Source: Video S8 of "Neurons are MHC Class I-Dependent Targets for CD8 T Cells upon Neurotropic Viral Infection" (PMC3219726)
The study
The authors ask how antiviral CD8 T cells interact with neurons infected by Borna disease virus (BDV), a neurotropic virus that replicates without killing its host cell. Primary cortical neurons from Lewis rat embryos (day 18) are infected one day after plating and cultured for about 14 days. CD8 T cells are sorted from the brains of BDV-infected Lewis rats and added to the neurons without further stimulation in culture.

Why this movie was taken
It gives a three-dimensional view over time of brain-derived CD8 T cells together with BDV-infected neurons. Neurons are loaded with calcein-AM (green, a dye that fills live cells); T cells carry the membrane dye PKH-26 (red). It is a single-panel Imaris 3-D reconstruction of confocal images taken at 37°C, seen in a tilted bounding box. The recording lasts about 38 min, played 280 times faster than real time; the clock is at bottom left. Scale bar 30 µm.

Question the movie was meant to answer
What do the T cells and the infected neurons do while together, does the appearance of either change, and if so where in the field?

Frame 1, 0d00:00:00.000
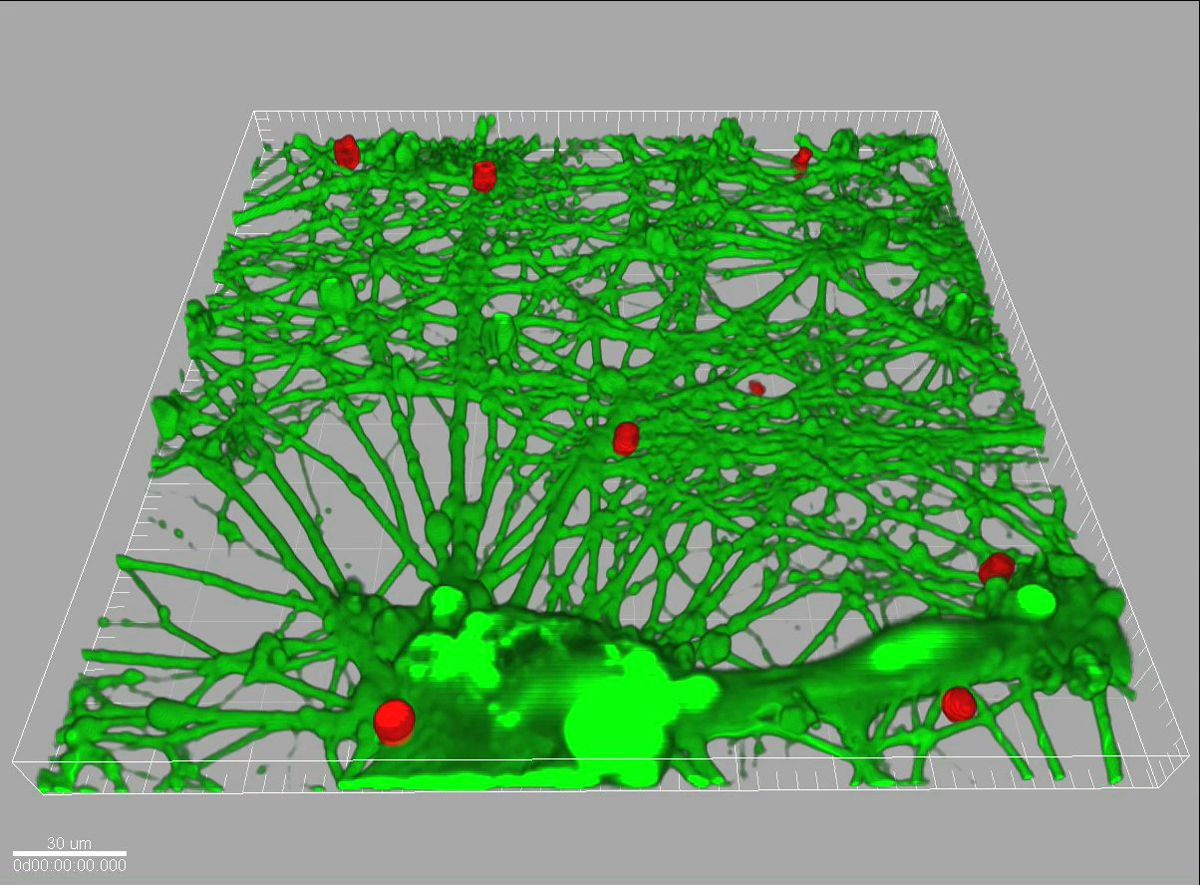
Two-week-old cortical neurons carrying a persistent BDV infection are alive and densely wired at the start. Calcein, trapped inside cells by esterases and intact membranes, fills clustered cell bodies in the foreground, a thick cable joining two clusters, and neurites that fan out into a mesh across the field. This fits a virus known to replicate without killing its host, although calcein reports viability, not infection, so the frame cannot show which cells are infected.

About eight PKH-26-labelled bodies, presumably T cells, are scattered through the network. Most are compact and rounded; one lies against the large cluster, two near the other cluster and its cable, and others among neurites. The smallest, in a gap in the mesh, could be a fragment or a partly hidden cell. Proximity alone does not establish a synapse.

In general, CD8 T cells crawl until their receptor recognises viral peptide on MHC class I, then stop and release perforin and granzymes, engage Fas, or secrete interferon-γ. Neurons usually display little MHC I and often resist rapid killing. The experiment therefore tests whether brain-derived T cells patrol or arrest here, and whether contacted neurons stay intact. Membrane rupture would release calcein quickly, while slower injury might first bead or retract neurites. One frame shows neither motility nor damage.

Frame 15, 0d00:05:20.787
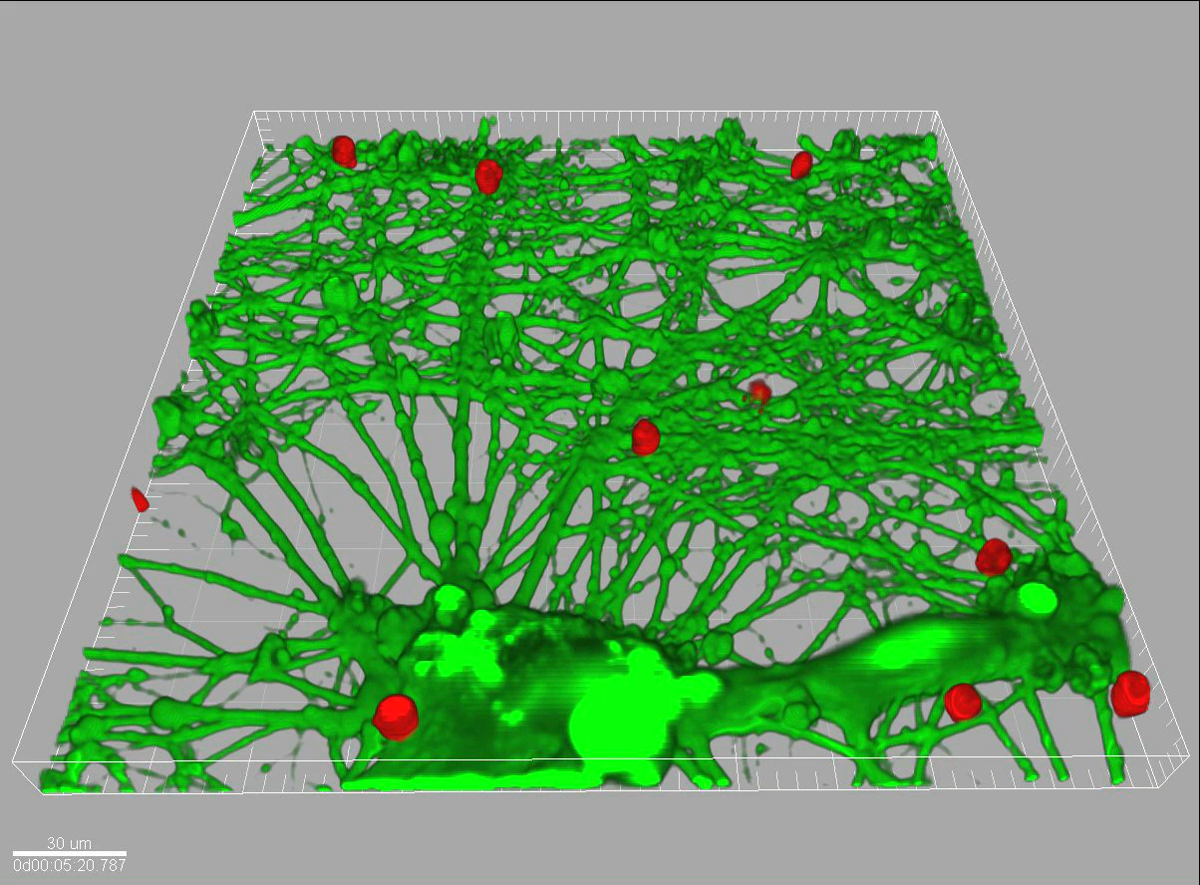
The T cells are mostly dwelling among the neurons rather than patrolling, with short bouts of crawling. The one on the mid-field neurites creeps roughly 5 µm along them in about the first two minutes, then stalls. The one behind the smaller cluster shifts a few micrometres away from it after about three minutes. The T cell on the large cluster and the one beneath the cable hold their places. T cells in resting lymph nodes move at about 12–15 µm per minute and fall below 4 µm per minute in stable antigen contacts (PMC6743022), so this slowness could reflect antigen-triggered arrest, though weak adhesion or the dense mesh could also cause it.

By about two minutes, a T cell comes into view beside the smaller cluster and rounds up there, while a slender one appears at the opposite margin; both probably entered from outside the imaged volume. The small body in the mesh gap enlarges and becomes irregular, with specks beside it and some overlapping calcein, so it could be a partly hidden cell, debris or a neurite overlap.

Neurons beside T cells keep their calcein and their main neurites, so no rapid lysis is visible. The faintest connecting threads in the fan behind the large cluster become thinner and interrupted, either an early change in the neurites or a loss of calcein from their thinnest parts.

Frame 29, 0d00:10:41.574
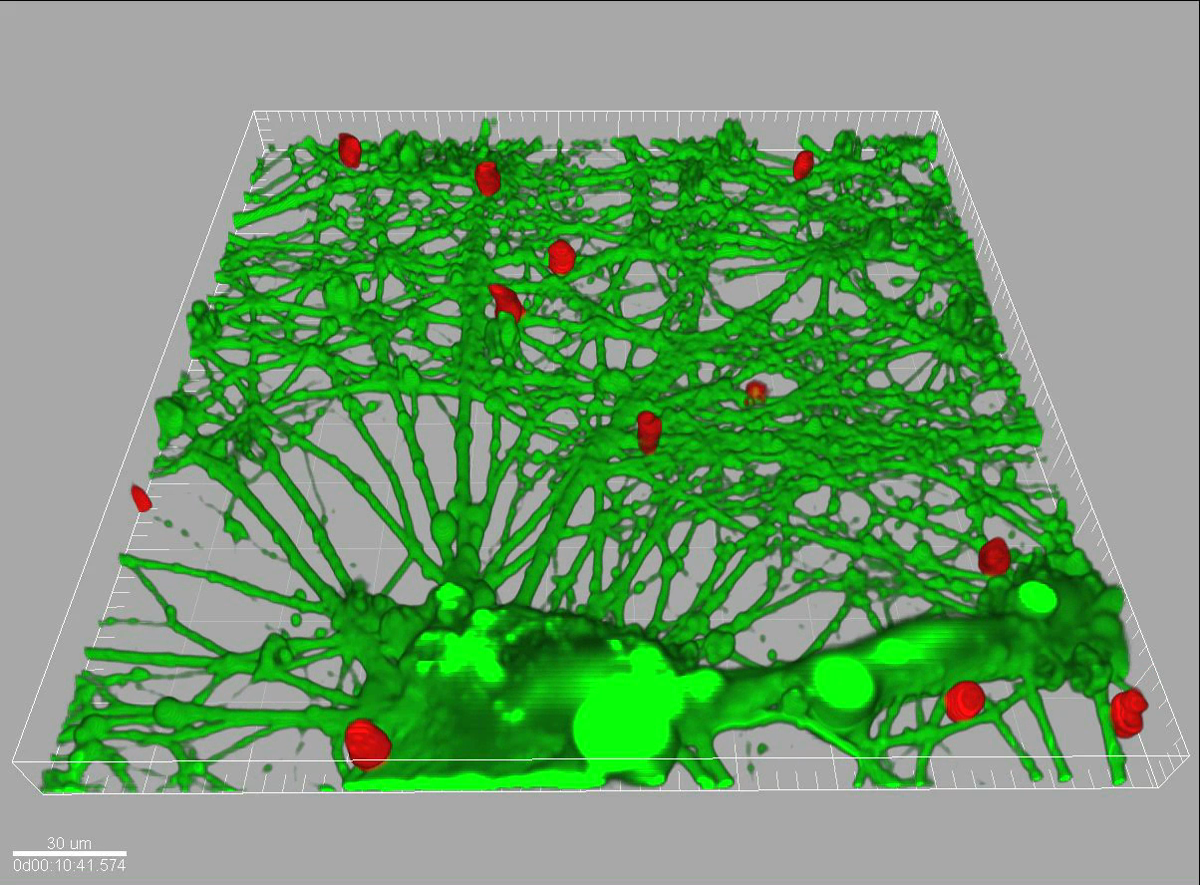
A neuronal cell body, or a bleb of its membrane, is probably swelling within the cable. From about 6.5 minutes a smooth, calcein-bright dome rises where the surface was flat, and its face is still widening at the end of this interval, when it measures roughly 12 µm. Water following ion entry could inflate a cell this way. The dome keeps its calcein, so its membrane has not ruptured, and neighbouring structures hold still, which argues against focus drift. A bright patch farther along the cable shrinks meanwhile, so a cell shifting position is also possible. More than 10 µm of clear space separates the dome from the nearest visible T cell, so direct contact as a trigger is unproven.

Two more T cells join the distant neurites. One emerges at about 6 minutes and repeatedly changes outline in place. The second first shows as a small cap at about 9 minutes, some 20 µm from the first, and fills out over the next half minute while the first keeps its size. It therefore probably entered the imaged layer separately, rather than splitting or dividing from the first. The T cell on the large cluster, still until now, creeps toward its edge.

Small swellings start to show along thin neurites in the distant mesh, possibly the beginning of beading.

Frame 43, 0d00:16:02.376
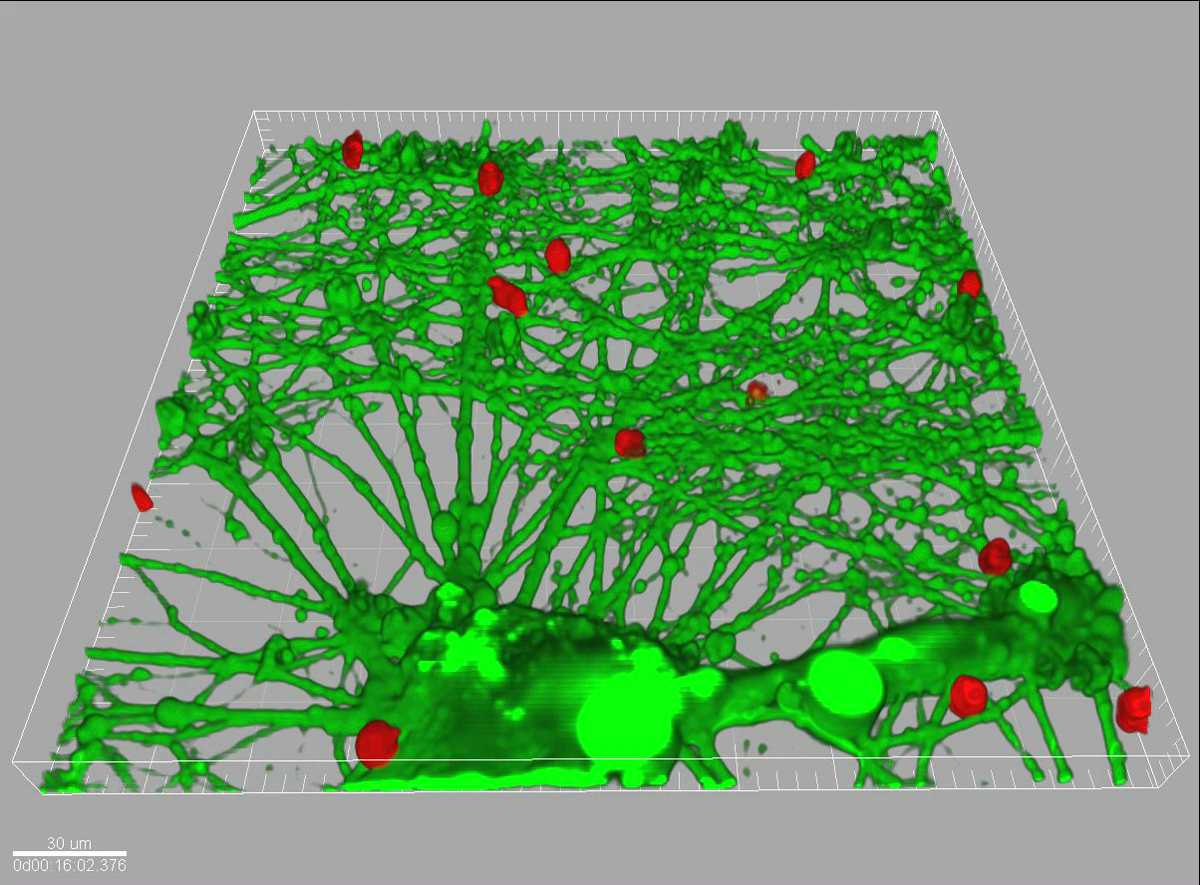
The swelling in the cable continues. The calcein-bright dome widens gradually by about another fifth, to roughly 15 µm, while the bright area on the smaller cluster is unchanged and those on the large cluster hold or shrink, favouring a local process over general drift. Its flat face probably marks where the cell meets the top of the imaged volume, so a rising cell body remains possible alongside osmotic swelling. Calcein is retained, so there is no sign of membrane rupture. No visible T cell touches the dome, leaving the trigger unknown.

The thin neurites of the mid-field and distant mesh are becoming beaded: rounded varicosities stand out along strands that were nearly even at the start. Stronger neurites in the fan behind the large cluster still look mostly smooth. In other work, beading follows osmotic or tension changes and microtubule loss (PMC11706780), so the network may be under strain before any cell body fails.

The T cells probe locally rather than patrol. The mid-field cell creeps about 5 µm back toward its starting place, mostly in the first three minutes, then slows and rounds up. One distant cell repeatedly changes shape while nearly stationary, consistent with actin-driven probing. The T cell at the large cluster edges slightly inward along it, and another appears at the far lateral margin by about 15.5 minutes.

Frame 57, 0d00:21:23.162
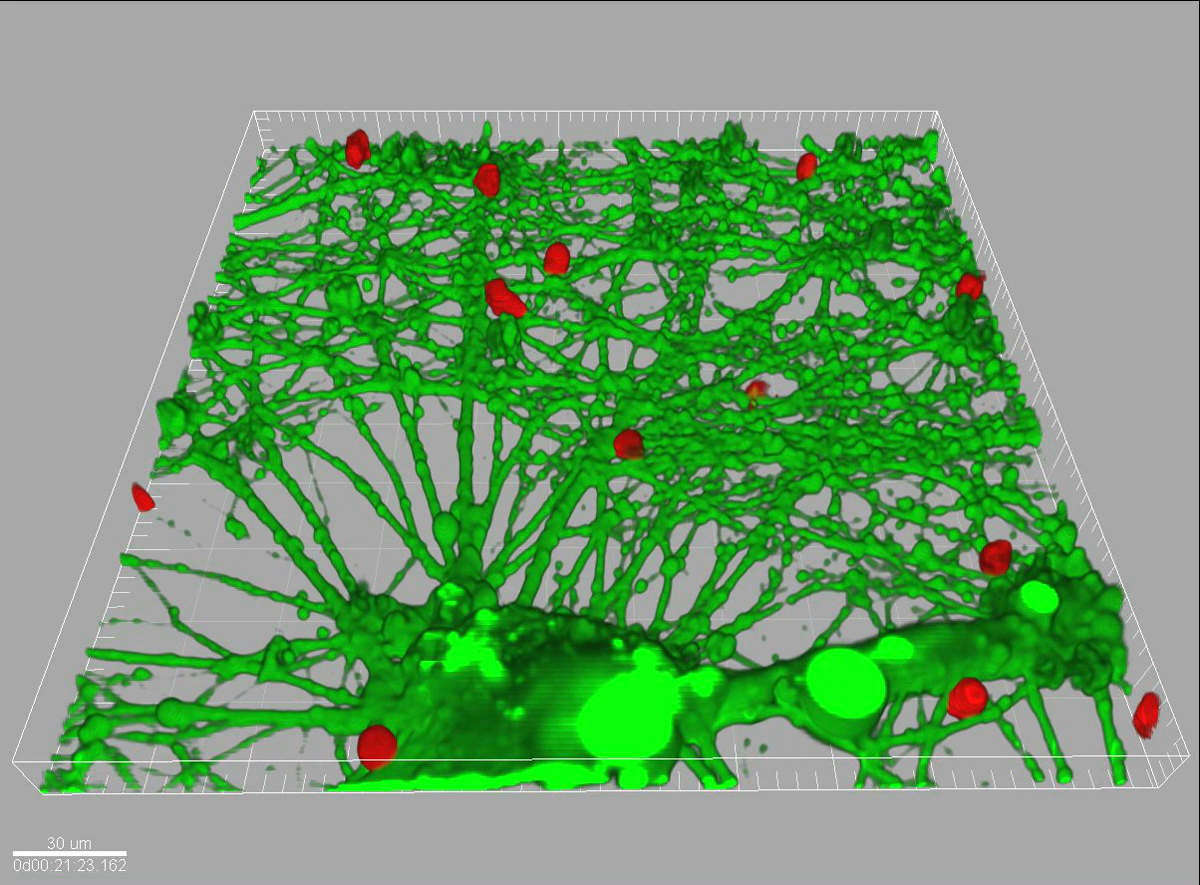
The neurites go on beading, mainly in the mid-field and distant mesh, while the neuronal cell bodies keep their calcein and show no rapid lysis. Varicosities in the mid-field mesh become more numerous and rounder, and the strands between them thin. The change is broad, so it does not map onto single T-cell contacts; whether it comes from T-cell products, light stress or dimming of the thin segments cannot be told here. The dome in the cable is close to a plateau: it widens only slightly, keeps its calcein and does not burst. If it is a swelling cell, ion and water entry may now be nearly balanced, though a cell body that has finished rising would look the same.

The T cells largely hold their positions. The mid-field T cell elongates at about 18 minutes and then rounds up again without leaving its neurites, which suggests cortical actin remodelling at a stable attachment. Such anchoring would fit antigen-dependent arrest, but contact alone cannot show that the receptor is engaged. The T cell at the near outer margin fluctuates, then narrows outward by about 21 minutes, probably as it crosses the edge of the imaged volume.

The small body in the mesh gap still shows both PKH-26 and calcein signal, with tiny specks beside it, so debris, dye transfer or overlap with a neurite remain possible.

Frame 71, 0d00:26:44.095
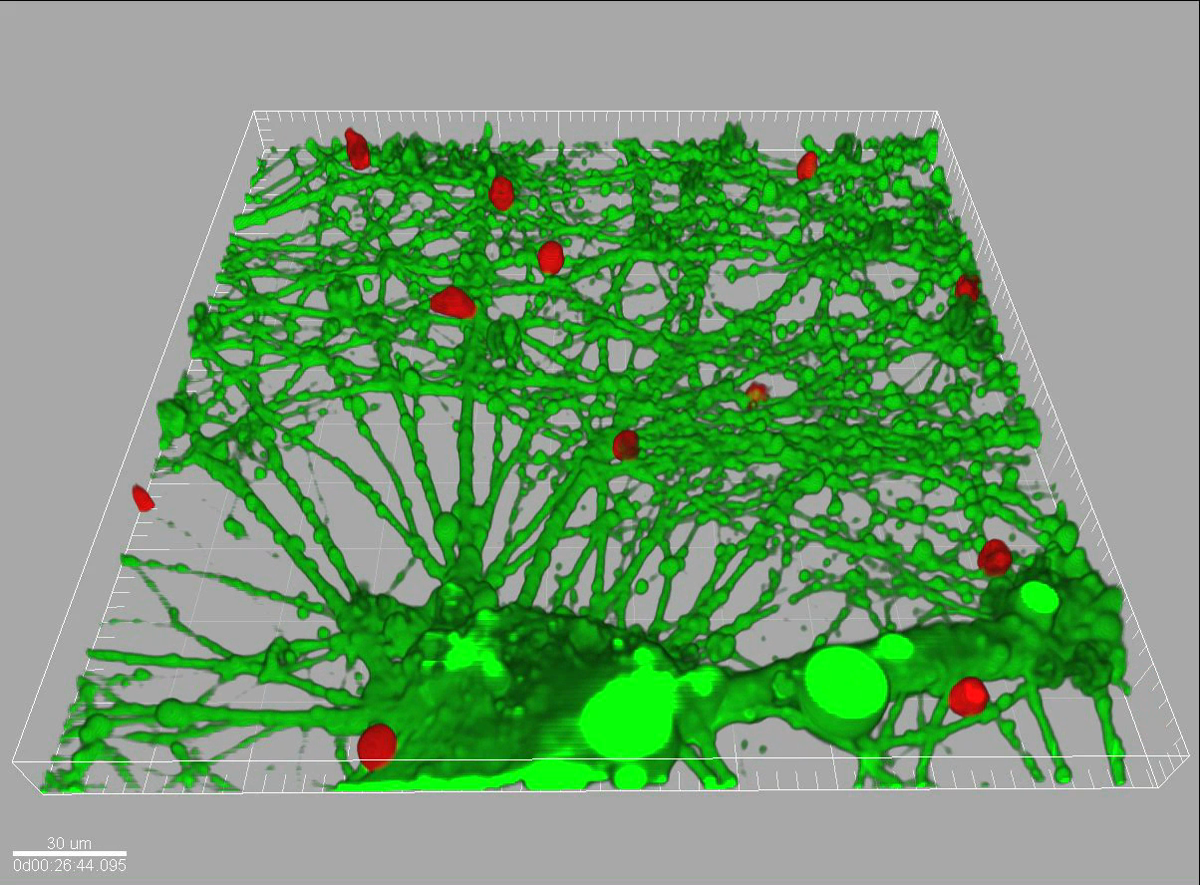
The beading that began in the mesh now spreads into the fan behind the large cluster, so the strain on the neurites is field-wide. Segments between varicosities thin progressively while the swellings stand out more. Local swelling with cytoskeletal breakdown could do this, for example after calcium entry. The beading is no denser near T cells than away from them, so a soluble mediator, light stress, or fading calcein that makes thin segments drop out are all possible. Over the large cluster the smooth coat turns uneven and its bright areas shrink somewhat, while the dome widens only a little and keeps its calcein, so no lysis is visible.

The T cells differ in behaviour. One on the distant neurites crawls roughly 10 µm between about 22 and 23.5 minutes, crossing a thick neurite bundle that partly covers it on the way, then rounds up and elongates again. Another distant T cell shifts a few micrometres after about 24 minutes. The T cell beyond the smaller cluster persists until 24 minutes and shrinks to a sliver by 25, so it probably left the imaged volume. Those at the clusters, cable and mid-field neurites stay anchored.

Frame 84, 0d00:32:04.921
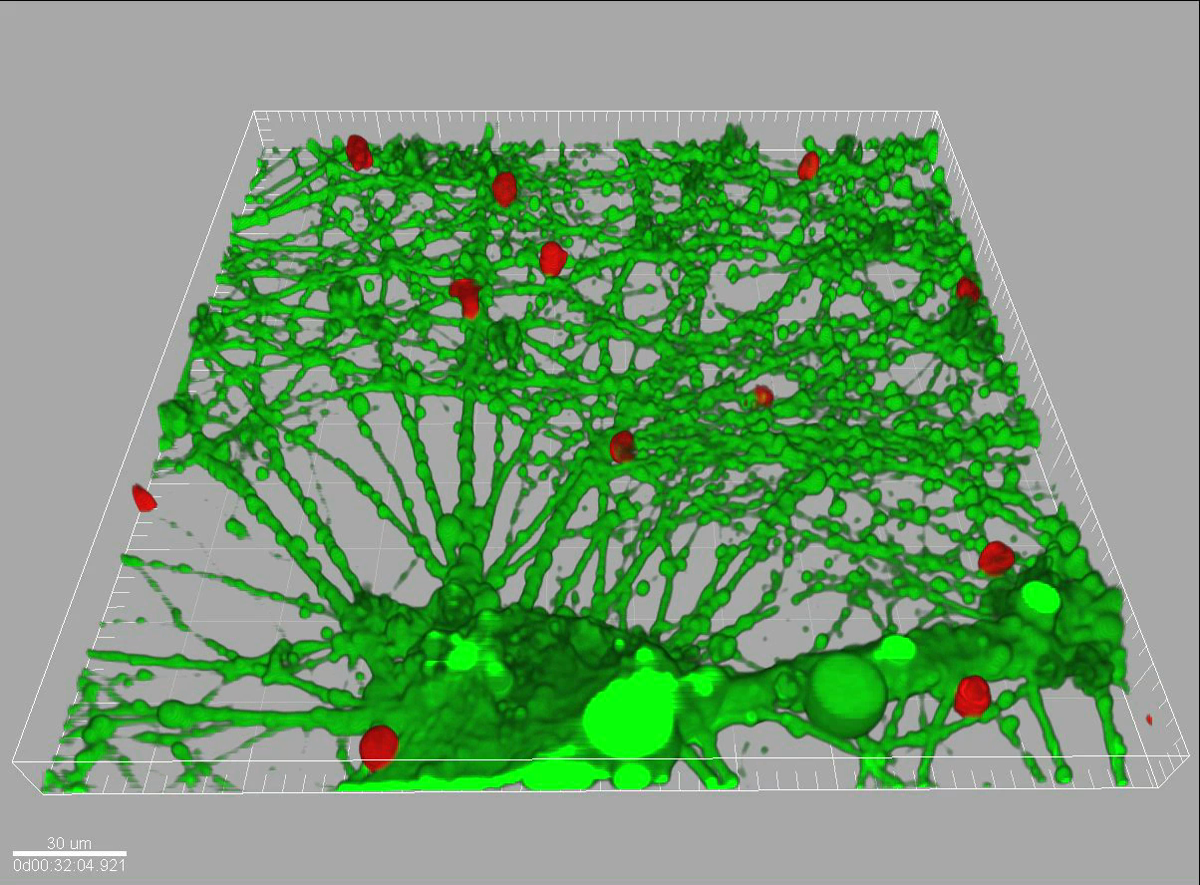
The cell forming the dome in the cable has probably begun to lose its membrane integrity. Its brightest face shrinks from about 28 minutes, then its calcein starts to fall at about 31 minutes and is down by roughly a quarter at 32. Because the face was saturated until then, the leak may have begun earlier. The adjacent bright patch and the main bright bodies of both clusters stay bright, so this is not general fading. The dimming dome keeps its rounded outline, as expected if small dye molecules leak through a permeabilised membrane before the cell body collapses. The sequence of swelling, plateau and progressive dye loss favours lytic injury over my alternative of a rising cell, though sinking below the top of the imaged volume could also dim the face. No labelled T cell touches it, so perforin-mediated killing is unproven; a soluble factor, unlabelled contact or light stress could contribute.

Neurite beading continues to spread across the mesh and the fan, away from T cells as well as near them. One distant T cell turns along a neurite bundle, rounds up, elongates and finally becomes forked, consistent with probing; most others stay anchored.

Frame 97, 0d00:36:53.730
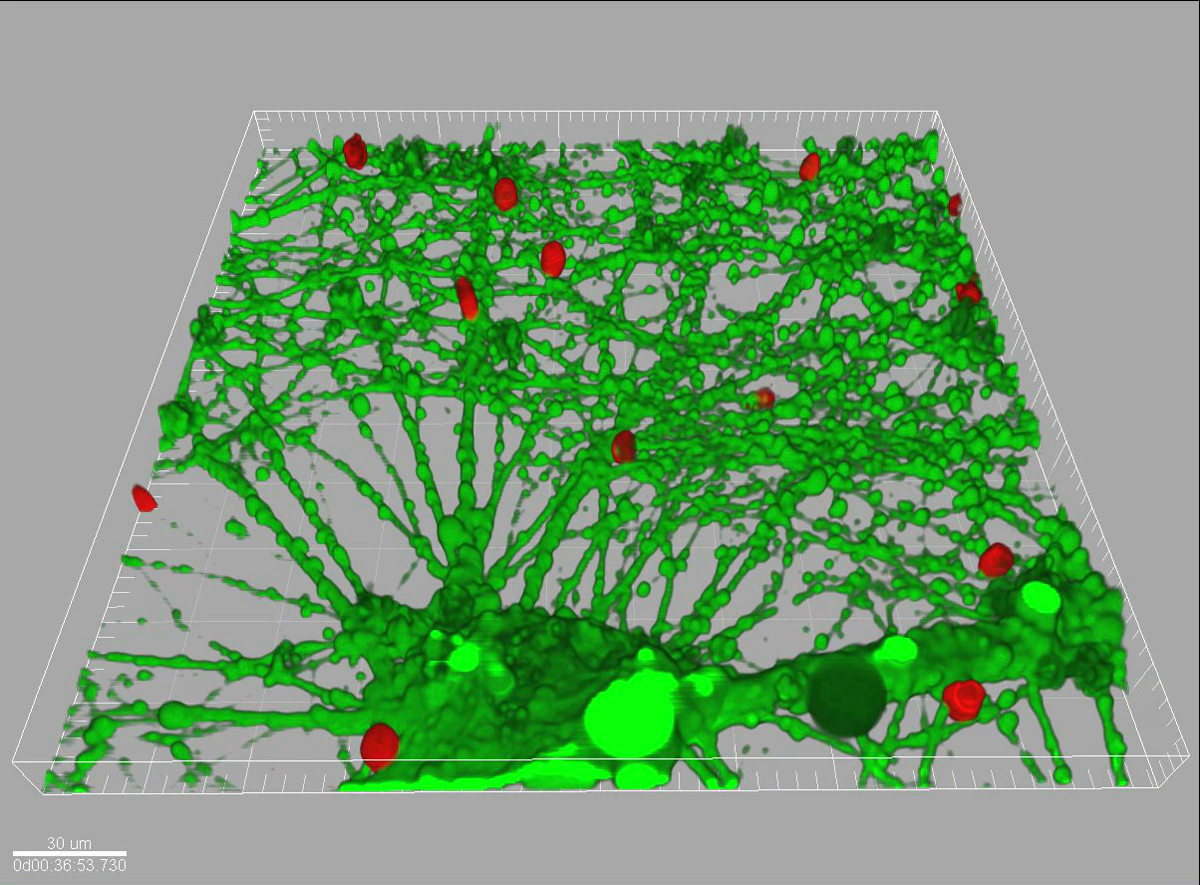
The cell in the cable goes on emptying its calcein without collapsing, which strengthens the case for a permeabilised membrane. Its signal drops steeply until about 35 minutes, then more slowly to a very dim level, as expected when a small dye diffuses out down a shrinking gradient. Loss over minutes suggests limited lesions or pores rather than a burst. The rounded face keeps nearly its full width, which weakens my alternative that the cell sinks from the imaged volume. Neighbouring cell bodies stay bright, so this rapid dye loss remains local.

Thin neurites beside the large cluster, toward the near lateral margin, now break up into rows of separate calcein-filled fragments, the fastest loss seen there so far. Either the links between swellings have become too thin to show their dye, or the neurites are fragmenting. Beading elsewhere advances more modestly and is still not centred on T cells.

The T cell beneath the cable, long anchored, broadens and shifts about 2 µm toward the dying cell at about 35 minutes. This follows the dye loss and stops more than 10 µm short of contact, so it does not show killing. The forked distant T cell draws in its branch and stretches along a neurite bundle, and another appears at the far lateral margin by about 36.5 minutes.

